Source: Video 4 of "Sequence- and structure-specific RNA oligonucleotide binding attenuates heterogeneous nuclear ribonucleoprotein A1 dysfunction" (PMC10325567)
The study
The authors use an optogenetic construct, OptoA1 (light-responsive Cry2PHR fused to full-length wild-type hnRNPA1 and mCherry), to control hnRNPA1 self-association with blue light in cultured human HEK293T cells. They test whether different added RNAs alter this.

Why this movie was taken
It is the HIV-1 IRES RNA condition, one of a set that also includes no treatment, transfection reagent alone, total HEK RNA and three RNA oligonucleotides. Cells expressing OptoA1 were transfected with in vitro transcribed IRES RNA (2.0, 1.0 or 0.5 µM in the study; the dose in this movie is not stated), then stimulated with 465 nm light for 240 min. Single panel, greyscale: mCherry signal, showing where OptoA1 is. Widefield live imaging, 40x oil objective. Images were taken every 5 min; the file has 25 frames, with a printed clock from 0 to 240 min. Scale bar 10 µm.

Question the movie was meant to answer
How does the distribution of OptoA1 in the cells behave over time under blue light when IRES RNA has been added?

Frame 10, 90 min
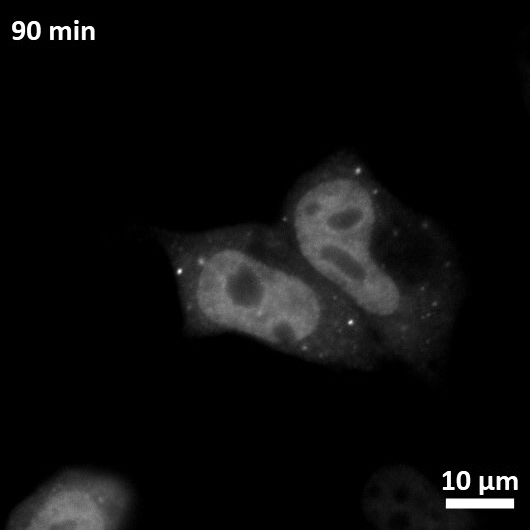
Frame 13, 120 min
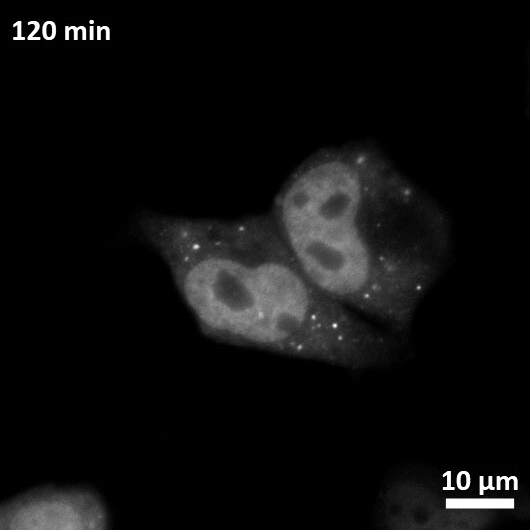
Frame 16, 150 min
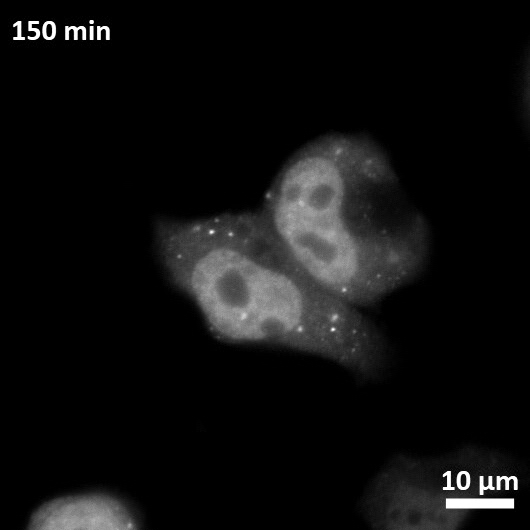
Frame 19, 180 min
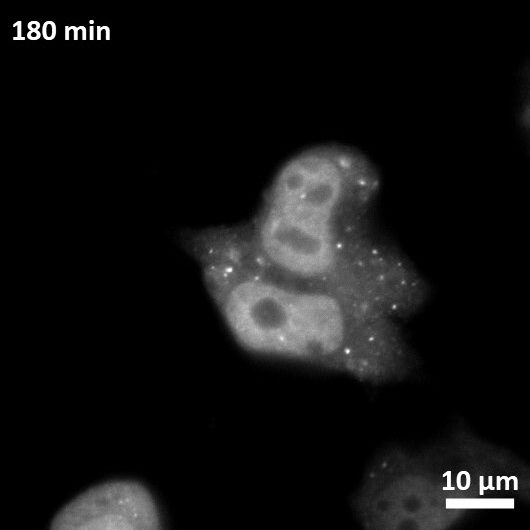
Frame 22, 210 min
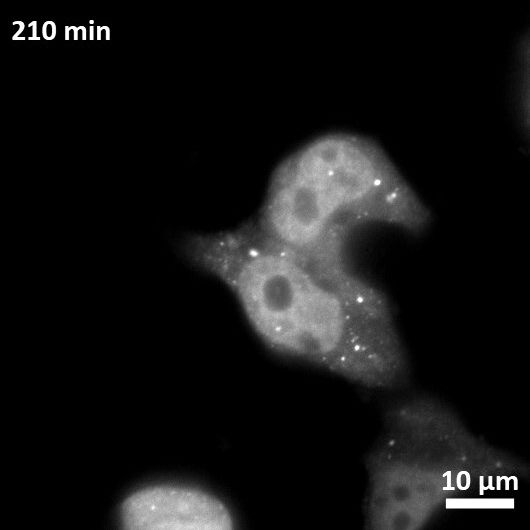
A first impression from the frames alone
One long-lived OptoA1 focus appears in each central nucleus, beside the nucleoli. Seen: each nucleus gains one prominent compact spot, about 50-70 min apart. Each spot keeps its place relative to the nucleoli while the nucleus translates, rotates and bends, and generally gains contrast, while cytoplasmic puncta rearrange between frames. Established: the notes cite earlier work in which full-length OptoA1 clustered only in the cytoplasm, with nuclear clusters appearing when the RNA-recognition motifs were removed. Inference: a nuclear site may locally overcome the solubilising effect of nuclear RNA. Candidates are a perinucleolar compartment, a Cajal or nuclear stress body, a transcription site of the transfected plasmid, or delivered IRES RNA that reached the nucleus. A single focus per nucleus argues for a specific scaffold over random nucleation. An envelope fold, or a cytoplasmic cluster in an envelope groove, is not excluded.

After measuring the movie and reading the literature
One lasting bright spot in each of two nuclei
In one field of cells where blue light makes the RNA-binding protein hnRNPA1 clump in the cytoplasm, both of the two nuclei that could be followed gained one small bright spot that kept roughly the same place near the nucleoli for about one and a half to three hours, though whether it lies inside the nucleus, and what causes it, is untested.

What cannot be tested comes first. This is one widefield plane of one field, with no dark movie, no envelope or body marker and no RNA label. So the cause of these spots, and even whether they lie inside the nucleus, remains open.

The spots themselves are real, in 2 of 2 nuclei that could be followed. In the lower nucleus one spot is the strongest local feature in 18 of 18 frames from 70 min. In the upper it is strongest in 13 of 14 from 110 min, but two of those are near ties and it is firm only from 150 min. Most fits give 0.6-1.1 µm width.

They keep their nucleolar neighbourhood while the nuclei move. The lower spot stays at 0.41±0.03 of the line between two nucleoli, with a late sideways drift. The upper stays 2.2±0.4 and 3.2±0.5 µm from two nucleoli using hand-read centres. Several measurements are less kind: automatic centres for the upper nucleus were unstable; registration recovered the upper spot in 11 of 17 frames and the lower in 0 of 18; and the lower spot's contrast wavers rather than grows.

Controls are thin. In five other movies no lasting compact nuclear spot was found, but only one scored nucleus, in S7, was clean. The S1 mask leaked onto cytoplasm, and a rim signal persisted at a nucleolar edge there. In S5, spots as bright crossed a nucleus in frames 19-22 and left, unlike those here. The cut-off bottom-left cell in this movie shows several spots, so one per nucleus is not a rule.

I favour an assembly held at a slow intranuclear site (about 70%, inferred). A cytoplasmic cluster in an envelope groove (about 27%) would also follow the nucleus. A pre-existing body brightening with expression would need no light. A single spot does not prove a scaffold.

The passages and figures I read do not report it. Fig 1E shows these cells with arrows on cytoplasmic clusters; Figs 4-7 show other conditions; the supplement was only partly read. The group's earlier paper reports cytoplasmic clusters only for full-length OptoA1. Another shows full-length hnRNPA1 forming nuclear puncta when TERRA, an RNA it binds, is co-expressed. Left as new is a single lasting spot in two nuclei, of unknown cause: a modest lead.

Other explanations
(1) Cytoplasmic cluster trapped in an envelope groove or fold: about 27%. For: single-plane widefield, would follow the nucleus. Against: no dark fold seen by eye at either spot, and it must occur in both nuclei. (2) Noise or speckle: about 3%; against, rank 1 in 31 of 32 frames, though upper frames 12-15 alone would not exclude it. (3) Within the intranuclear reading, a pre-existing body or transcription site made visible by rising expression and better focus, without light-driven clustering: about 40% of that share. For: nuclear level rises strongly and early frames are dim. Against: upper spot is not detected in frames 9-11. (4) IRES RNA in the nucleus seeding the spot: untested; the main text (Fig S13) reports a tagged oligonucleotide, not IRES RNA, in both nucleus and cytoplasm. (5) Chance nucleation of one droplet then trapped by chromatin: not separable from a specific scaffold with two nuclei.

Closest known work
Nearest in system: PMC7998649 (opened, passages): full-length OptoA1 clusters seen only in the cytoplasm, nuclear OptoA1 'predominantly diffuse'; the prion-like domain without RRMs forms nuclear clusters. Nearest in kind: PMC12019227 (opened, passages): GFP-hnRNPA1 is even in HeLa nuclei, but co-expressed TERRA, an RNA it binds, gives full-length hnRNPA1-TERRA nuclear puncta not at telomeres, with similar results in 293T. Left as new: only a single lasting spot per nucleus of light-stimulated full-length OptoA1, in 2 nuclei of one field, cause unknown. PMC10824145 (opened, passages): perinucleolar compartment, a candidate site only. PMC11058242 and PMC13392045 (abstracts only): plant phytochrome B condensates at defined subnuclear sites.

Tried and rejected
Whole-nucleus affine registration: partly worked for the upper nucleus, failed for the lower. Automatic nucleolus centres for the upper nucleus were unstable and disagreed with hand readings. Steady growth in contrast: rejected for the lower spot. S1 as a clean negative: rejected, mask leaked. 'Single spot per nucleus' beyond the two central cells: the bottom-left cell, cut by the frame edge, shows several spots in frames 19-21, nucleus and cytoplasm inseparable, not counted, but it speaks against a general rule. A faint spot inside the lower large nucleolus late on was seen, not measured. A persistent rim signal in the S1 nucleus (0.11-0.17, median 7 sd) lies on a nucleolar edge, where the filter rings; it was not treated as a compact spot, though it shows that a persistent perinucleolar maximum can occur without added RNA.

